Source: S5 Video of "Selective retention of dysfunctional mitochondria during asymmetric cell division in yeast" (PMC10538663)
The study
The authors use oxidative stress, either added from outside or made inside mitochondria, to test how it affects mitochondria and their passage from mother cell to bud in Saccharomyces cerevisiae.

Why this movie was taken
It is the D-alanine treatment; S4 Video is the matching control with L-alanine. Wild-type cells carry Su9-DAO, a D-amino acid oxidase targeted to the mitochondrial matrix, which makes hydrogen peroxide there when given D-alanine (100 mM here) but not L-alanine. Mitochondria are labelled with mitochondria-targeted GFP (mtGFP). Fluorescence z stacks (0.5 µm steps) were taken every 3 min for 180 min at 30°C and deconvolved; playback is 2 time points per second. DIC (transmitted-light) images, showing cell outlines, were taken only at the beginning and end; the first and last frames here are these grey images. The exact delay between adding D-alanine and the first frame is not stated. No printed clock or scale bar is visible in the two frames seen.

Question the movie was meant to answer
What do the shape, movement and mother-bud distribution of mitochondria look like over time in cells given D-alanine?

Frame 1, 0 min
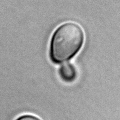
A budding yeast cell is partway through building a daughter: the mother carries one bud, still well under half her size and open to her through a narrow neck. That bud size suggests S phase or G2, when mitochondria would normally already be entering the bud. The paler zone in the mother, away from the neck, is probably her vacuole.

Yeast cannot make mitochondria from scratch, so the daughter must inherit them. From other work, the mitochondria form a branched tubular network under the cortex, remodelled by fusion and fission. The motor Myo2, attached through Mmr1 and Ypt11, pulls tubules along actin cables into the bud, while Num1-containing anchors hold some back in the mother.

The experiment challenges this sharing from inside the organelle. Su9-DAO in the matrix oxidises D-alanine, releasing hydrogen peroxide (with pyruvate and ammonia) where it can damage mitochondrial components. The question is whether the network keeps its shape and still reaches the bud.

Both cell bodies have smooth, intact outlines, with no visible shrinkage or lysis. This transmitted-light image does not show mtGFP, so mitochondrial form and any inheritance so far remain unknown, and D-alanine may already be acting.

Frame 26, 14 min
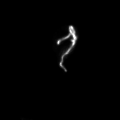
The mother's mitochondria are a connected tubular network, and one tubule has already entered the bud. mtGFP runs almost without a break from the side of the mother away from the bud, past the neck, and ends about midway into the bud. That path fits Myo2 pulling a tubule along actin cables, though the motor is not seen. The opening outline is a still held on screen, so this first mtGFP stack also belongs to about 0 min. The neck crossing is therefore well supported, and the tubule entered before recording began. Stacks follow every 3 min, and times from here on count from this one.

Most of the matrix signal stays in the mother, in a thick, looped stretch far from the neck that may be bundled tubules. A side branch ends in a brighter knob, perhaps held at the cortex by a Num1 anchor.

The network has not broken into fragments, so any peroxide made so far has not visibly dismantled it. mtGFP reports matrix shape and position, not oxidation or membrane potential, so hidden damage remains possible.

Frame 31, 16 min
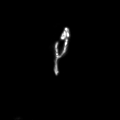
The mother's mitochondria have been rewired within the 3 min since the first stack, while a continuous tubule still leads toward the bud. The side branch no longer visibly joins the looped region far from the neck. An arm whose free end lies near the old knob now meets the main tubule at a Y-shaped junction on the bud-facing side. Fission at one end and fusion at the other would explain this, but a sliding branch point or overlapping tubules could look similar. The bright knob has gone, so the anchor suggested earlier is less certain.

The bud-directed tubule is broader toward its tip, which may mean that more mitochondrial material has arrived, or that the tubule has folded or doubled back.

Far from the neck, the matrix signal has gathered into bright clumps, with narrow dim gaps separating them from the tubule below, and both arms look slightly beaded. These could be constrictions or early breaks, perhaps a peroxide effect, but ordinary remodelling or deconvolution could produce them too. Neither widespread fragmentation nor loss of the bud-directed tubule is visible.

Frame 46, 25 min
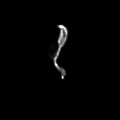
The bud is holding on to its mitochondria while tubules break and rejoin (6 to 12 min). At 6 min a separate mtGFP dot lay beside the advancing tubule tip. By 9 min a clear gap left a short piece isolated on the bud side, and by 12 min tubule again spans most of that gap. Fission then fusion would explain this, as would a stretch too thin or dim to detect. The tip now reaches slightly deeper than at 3 min, although the isolated piece had reached deeper still, so advance and recoil alternate. Myo2-driven transport fits the net advance, though bud growth could contribute. A persistent bend in the tubule probably marks the neck.

In the mother, the free arm rejoined the far region by 6 min, closing a loop. Between 6 and 9 min its bud-facing junction shifted away from the neck, leaving a longer single tubule. The junction may have slid, or the arms zipped together.

The earlier clumps and beading have largely resolved, so they now look more like reversible remodelling than lasting peroxide damage. A bright tip in the bud still looks barely connected.

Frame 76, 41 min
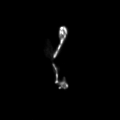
The bud is accumulating its own mitochondria, while the tubule linking it to the mother repeatedly parts and rejoins (15 to 30 min). The share of matrix signal lying beyond the neck rises from about a fifth to about a third. The leading tip moved deeper from 12 to about 24 min, then advanced little. By 30 min a small looped cluster has replaced the simple tip, so material has probably branched or folded there. Myo2 transport and bud growth could explain the advance; in other work, Mmr1 tethers mitochondria at the bud tip (PMC5766657).

A gap opened near the presumed neck at 21 min. By 24 min there were three pieces, with breaks in the mother and on the bud side. The bud-side ends were offset, which favours real fission over a merely dim stretch. By 27 min the tubule was continuous again, probably through fusion, but at 30 min it is parted near the neck once more.

In the mother, the far loop opened into free arms by 15 min, re-closed by 24 min and is now a compact knot. Peroxide may be promoting breaks, but fusion apparently still works and the bud keeps its share.

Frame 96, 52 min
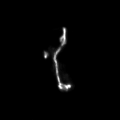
The mother and bud have re-established a continuous mitochondrial link after their longest separation yet. The gap near the presumed neck lasts from 30 through 39 min. By then the bud-side tubule has an arm reaching back beside the mother's free end, probably inside the mother. At 42 min the mother's tubule runs unbroken into the bud, and an isolated mtGFP piece sits where that arm ended. Fusion at the bend plus fission of the arm would explain both, though a dim stretch or overlap remains possible.

In the bud, the cluster unfurls by 33 min into a curved tubule with a free arm, likely following the cortex, then compacts again and by 42 min spreads as a mass near the bud's far end. The mother's knot meanwhile opens into a single tubule with a small loop. The bud's share of the matrix signal rises from about a third at 30 min to nearly half at 42 min, which supports net transfer to the bud. Each stack is displayed at its own maximum, so such shares can be compared over time but raw brightness cannot. Matrix peroxide has therefore not visibly stopped remodelling or bud retention, although the new fragment could be an early stress effect.

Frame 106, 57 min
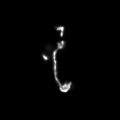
The mother's network is dividing between a part she keeps and a part still joined to the bud. At 45 min the tubule narrows just beyond the small loop, on the side away from the neck. By 48 min a clear gap has opened there, and this pinch-then-gap order favours real fission, probably by the dynamin Dnm1. The far piece stays at the mother's distal end, bent into a hook that may follow the cortex, while the bud-connected part shifts toward the neck and its loop now looks like an open fork. Anchoring at one end and Myo2 pull at the other could separate them this way; in other work, Mfb1 holds mitochondria at the mother's distal tip, while Num1 tethers them around her cortex and is needed for normal fission (PMC5766657).

The isolated fragment has barely moved and has not refused, so it may also be tethered. The bud's mass opens into a cup-shaped mesh near the tip, still fed by an unbroken tubule that is now thicker and beaded. The mother's mitochondria are in more pieces, perhaps because of peroxide, but bud inheritance continues.

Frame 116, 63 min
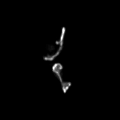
The mother and bud now hold separate mitochondrial networks, divided near the presumed neck, each with about half of the matrix signal. By 51 min the mother's distal hook had rejoined the fork, probably by fusion, so the split at 48 min was brief rather than the lasting partition I suggested. The link had meanwhile narrowed just beyond a bright knob near the neck, and by 54 min the gap is wide. Pinching followed by retreat favours fission, perhaps by Dnm1. The mother's new end swings sideways to where the isolated piece lay, so that piece has probably fused back into her network.

In the bud, matrix signal thickened into a doubled, ladder-like stretch by 51 min, then became an open curl on the bud side of the neck by 54 min. A thin tubule joins it to a smaller tip cluster, suggesting that material spread back from the tip or that the cut tubule recoiled. Curling could reflect peroxide stress, but fusion persists and the bud keeps a substantial share. Earlier gaps healed, so this separation may not be final, and it does not show cytokinesis.

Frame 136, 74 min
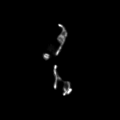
The mother and bud keep separate mitochondrial networks, and the mother's network now sheds one piece. The gap near the presumed neck stays open from 54 to 66 min, the longest separation so far, although cytokinesis cannot be judged from mtGFP.

The mother's sideways arm stays attached through 63 min. By 66 min it is gone, leaving a compact round body near its former tip and a blunt tubule end where it had bent. Fission followed by rapid curling or rounding would explain this. In other work, oxidative stress breaks yeast networks into smaller, more compact units (PMC4570932), so peroxide may contribute, but a folded tubule could look similar. The rest of her network stays connected and opens into loops, so remodelling continues.

In the bud, the curl straightens by 57 min and later bends again, arguing against lasting stress damage there. By 66 min that tubule has a free arm, and only a faint strand links it to the tip cluster. The cluster spreads and compacts but stays near the bud tip, consistent with retention there.

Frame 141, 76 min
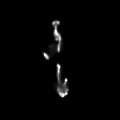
The mother's detached mitochondrion changes shape without rejoining, while the two networks stay separated near the presumed neck. The round body of 66 min is, 3 min later, a short, bright rod in nearly the same place. It was therefore more likely a curled or folded tubule, or a disc now seen edge-on, than a stably swollen, peroxide-damaged sphere. Its fixed position suggests tethering, perhaps by Num1.

The mother's open loops have collapsed into a thicker single tubule with a small side knob, and her far end now carries a curled or forked cap. Folding or zipping could do this without any new fission.

In the bud, the tip cluster spreads into a cup, probably lining the cortex at the bud tip. The tubule from the neck side now appears to run into it through a thin, dim stretch, and its free arm is no longer distinct. Fusion would explain this, but so would overlap. The bud's mitochondria thus stay concentrated at the tip and still remodel within minutes, despite any matrix peroxide.

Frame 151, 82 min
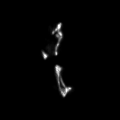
The bud's mitochondria reorganise from a tip-weighted cup into one elongated network spanning much of the bud. At 72 min the tubule from the neck side carries a side knob and meets a thin, rim-like cup. By 75 min two nearly parallel tubules run from a thickened neck-side end to a V-shaped tip, with a short spur. A new arm may have grown from the knob and fused at the tip, or the cup may have been drawn out into strands. Either way, the link suspected at 69 min now looks real, and matrix material is less concentrated at the tip.

The mother's isolated piece swings toward her tubule's end at 72 min, trailing a dim tail, then swings back by 75 min without lasting fusion. It is therefore not fixed in place, as I suggested, though one end may be tethered while the rest pivots. Her main tubule is thinner, and its far end refolds into a beaded arm and a small loop or knob. The gap near the presumed neck persists.

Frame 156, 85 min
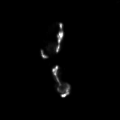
The bud's mitochondria swing back from an elongated network to one weighted toward the tip. Of the two parallel tubules at 75 min, only one thin strand remains at 78 min, running from a small forked or looped neck-side end to a dim, hollow ring with a bright crescent at the bud tip. The quick return of a rounded form favours strands drawn out of a cup and pulled back over new arm growth, so the spreading I described at 75 min was transient. The ring could be a thin sheet or cup under the cortex, a tubule curled around a vacuole, or a swollen, peroxide-stressed mitochondrion; whether it persists should help tell.

The mother's side arm and small loop fold into a thick middle stretch, with narrow waists on either side. These may be fission sites, but no clear break has opened. Her isolated piece unfolds into a bent rod, probably along the cortex, so it is a flexible tubule rather than a rigid remnant. The gap near the presumed neck remains open.

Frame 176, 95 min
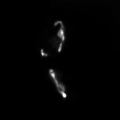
The bud keeps its mitochondria concentrated at its tip, while the network behind them keeps changing form. A bright knob stays at the bud tip throughout, consistent with Mmr1-type retention. The dim ring shrinks into a mesh by 81 min, spreads into faint patches at 84 min, and is a narrow loop by 90 min. This argues against a stably swollen, peroxide-damaged sphere and favours a thin sheet or looped tubule. The bud's neck-side end also loops, straightens and draws back slightly, widening the gap from the mother.

The mother's waists vanish by 81 min, return, and look almost broken at 87 min, but her tubule is continuous again at 90 min. They were thus not committed fission sites, or any cuts quickly re-fused. Her far end now extends a thin, beaded arm, probably along the cortex.

Her isolated piece stretches thin toward the neck at 84 min, then recoils without fusing. Its outer end barely moves, strengthening the case for a tether there, with a transient pull on the free end.

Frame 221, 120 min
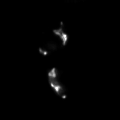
The bud's mitochondria shift from the tip into the middle of the bud, while the piece left at the tip repeatedly parts from the main network and rejoins it. Between 90 and 93 min the neck-side network opens into a broad mesh. The tip third's share of the bud's matrix signal falls from about 40% to about 20% and stays low through 117 min; the middle gains it, and the neck-facing third does not. A gap isolates the tip piece at 99 min, but by 105 min a tubule again runs unbroken to the tip. A separate dot at 108-111 min is followed by a continuous tubule at 114 min and a separate dot at 117 min. Repeated fission and fusion would explain this, as would a link stretched too thin to see; either way a tip contact persists. In wild-type cells, Dma1/Dma2-driven loss of Mmr1 frees most mitochondria from Myo2 and lets them spread through the daughter (PMC9010424). That release could explain the shift, but neither protein nor cytokinesis is visible.

In the mother, the far arm parts at 96 and 108 min, reconnects in between, and is a dim speck by 117 min. Her main tubule retreats from the neck and branches. Her isolated piece unfolds, then rounds partly into a bright dot without fusing. Peroxide could favour the breaks, but reconnection continues.

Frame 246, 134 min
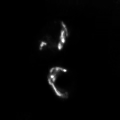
The daughter's mitochondria rebuild one branched network around her cortex, and the mother repairs part of hers. In the bud, the two clusters are bridged by parallel tubules at 120 min. By 123-126 min a tubule reaches the tip and the bright dot there is no longer separate, probably through another fusion. From 126 min the neck-side arm bends and lengthens across the neck-facing end, and by 132 min it gives a curved network around a dark space, perhaps her vacuole. That arm no longer points at the mother, which fits a closing or closed neck, but cytokinesis remains unseen.

The mother sends a faint strand toward the neck at 120 min, gone by 123 min. Her far speck rejoins the main tubule as a thin arm by 129 min, then her network straightens along one side, with a narrow break or waist near its neck-side end by 132 min. Her isolated piece changes from dot-ended to hooked and moves away from the neck between 129 and 132 min, still without fusing. Matrix peroxide has thus not visibly blocked network rebuilding, especially in the bud.

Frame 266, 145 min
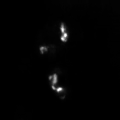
The daughter's network draws in from the cortex and becomes lumpier, so the single curved network I described at 132 min was brief. By 135 min her neck-facing arm has shortened, and the long tubule toward the tip has given way to a bright knob with only faint signal beyond. By 144 min a thick rod and side knob connect through a narrow link to that bright clump, and a dim crescent stays at the tip. Released cortical contacts and recoil could explain this, with possible fission near the tip; the crescent probably marks a remaining anchor.

The mother's main tubule also contracts, pulling away from the neck into bright, closely packed lumps. Her isolated piece shifts back toward the neck between 135 and 138 min, undoing its move away at 132 min, so any tether is movable; it reshapes but still has not fused.

Compaction in both cells could reflect accumulating peroxide stress, but earlier compact forms reopened, so it is not yet clear damage.

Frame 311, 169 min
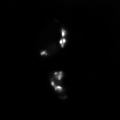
The mother's and daughter's mitochondria stay compact and now rearrange less than before, so the clumping seen at 144 min looks more lasting than earlier compact forms, which reopened within minutes. The change from one stack to the next is about a third smaller in the mother than in the first hour, while an L-alanine control cell (S4 Video) shows no comparable drop and keeps long, smooth tubules at this stage. In the mother, two bright knobs sit side by side from 147 min onward, and by 171 min a narrow waist nearly separates them from the rod behind. Accumulating peroxide damage could cause this, though a quiet phase between rounds of budding could too.

Her network can still extend: by 147 min a thin, dim tubule reaches toward the neck side, holds until about 156-159 min, then is a thicker stub by 162 min. This suggests a tubule pulled or anchored at its tip, then released to recoil. It does not reach the daughter. Her isolated piece keeps bending, from arch to rod to zigzag, without fusing.

In the daughter, the neck-side rod becomes a forked cluster, and its link to the bright clump dims to a faint strand by 171 min, perhaps an early fission. The weak crescent at her tip persists, consistent with an anchor there.

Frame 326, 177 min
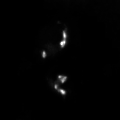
The daughter's compact mitochondria can still open and reconnect, so the clumping I called more lasting at 171 min is not a fixed collapsed state. By 174 min her bright distal clump unfurls into a slim tubule that meets the neck-side cluster, apparently closing a ring. By 177 min that contact is lost and the clump is bright and rounded again. Brief fusion then fission would explain this, as would a flexible tubule touching or overlapping without fusing. By 180 min, the last stack, the neck-side cluster is a small mesh and the clump has lengthened toward the tip, where the weak crescent is no longer distinct; it may have been drawn in or become too dim to detect.

The mother's network changes less. Her two knobs persist, but the waist behind them is bridged again by 180 min, so it was not a committed fission. Her isolated piece keeps bending and turns crosswise to its earlier line without fusing. Matrix peroxide may favour compaction, but it has not abolished movement or remodelling.

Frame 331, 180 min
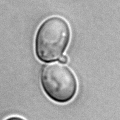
The mother has started another division: a small new bud, apparently continuous with her, emerges beside the old neck. It must have appeared at some unknown point since 0 min. Re-budding implies that the previous cycle has finished, so the mother and daughter have almost certainly divided, though they still touch. The daughter is now nearly mother-sized and shows no bud, fitting the longer G1 known for new daughters (PMC2756959). Both cells remain intact.

In the last mtGFP stack, taken at about the same time, mitochondria lie along the mother's side leading to this bud, probably between vacuole and cortex, but stop short of it, with no signal inside. In other work, mitochondria usually enter buds early, and an L-alanine control mother (S4 Video) already has mtGFP in her next bud by 105 min, though she began later in the cycle. So this bud may simply be very young, or peroxide may be delaying budding or entry; one cell each cannot decide.

The extension I described at 147-159 min ended close to this bud site, so it may have been directed there, and a quiet phase between budding rounds now explains the mother's compaction less well. D-alanine treatment has blocked neither daughter growth, inheritance of mitochondria by the first bud, nor re-budding.

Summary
Yeast must pass existing mitochondria to each daughter. In other work, Myo2 pulls tubules along actin cables into the bud while anchors keep some in the mother. Here Su9-DAO should make peroxide inside those mitochondria, though no frame measures it. Times below count 3 min per mtGFP stack from the first one.

At 0-12 min a mostly continuous mtGFP tubule ran from mother into bud. From 21 to 42 min it parted and rejoined near the presumed neck while the bud's share of the signal rose from about a fifth (12 min) to nearly half. The networks separated by 54 min and were not seen to rejoin; each then held about half the signal. The bud kept mitochondria weighted to its tip until 90 min, shifted them into its middle at 93 min while a tip piece detached and reattached repeatedly, then rebuilt a curved network by 132 min. The mother kept a main network plus a piece detached at 66 min. Both cells' mitochondria compacted from 135-144 min, but some remodelling continued to 180 min. By 180 min the daughter was nearly mother-sized and the mother had re-budded.

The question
Partly answered. For this one cell, mitochondria stayed largely tubular and mobile for over two hours, with repeated apparent fission and fusion, and about half the signal reached the bud. The stacks at 42, 69 and 132 min show the bridge, separation with tip retention, and networks in both cells. Nothing resembles the break-up into many nearly immobile dots within minutes in the cells given 0.5 mM external H2O2 (S2 Video).

The L-alanine control (S4 Video) differs mainly late: its cells keep long, smooth tubules to 180 min and keep rearranging, while here traced tubule length falls to about 60% of its early value and the mother's rearrangement slows. Late compaction is thus the best candidate for a D-alanine effect, yet clumps still opened, as at 174 min.

The movie shows no inheritance failure in this cell, but one treated and one control example, started at different cell-cycle stages, cannot show whether D-alanine alters inheritance on average. mtGFP reports neither oxidation nor membrane potential, and outlines exist only at the start and end.

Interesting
1. The mother's detached piece bent and stretched from 66 to 180 min without visibly fusing. It may have lost membrane potential, whose dissipation blocks inner-membrane fusion in yeast (PMC3500310), or been tethered out of reach. Its persistence is fairly clear, the cause a guess. Combine a potential dye, a matrix peroxide sensor and labelled Num1, and use photobleaching to test matrix continuity.

2. The bud's mitochondria left the tip abruptly: the tip third's share of bud signal halved between 90 and 93 min, about 40 min after the two networks separated, and the middle gained it. This could be release from Myo2 by Mmr1 degradation, which in wild-type cells lets mitochondria spread through the daughter (PMC9010424). The shift is clear, the mechanism a plausible guess. Image Mmr1, Myo2 and a septin or actomyosin-ring marker, and delay Mmr1 degradation.

3. The mother went from a medium-small bud to only a small, mtGFP-free new bud in 180 min. About 130 min after the last mother-daughter link her new bud was still empty, against about 100 min to mtGFP entry in the L-alanine cell. Peroxide could delay the cycle or mitochondrial entry, but cell-to-cell variation or illumination could too. Confidence is low. Compare many L-alanine and unilluminated cells, with frequent outlines and a bud-neck marker.

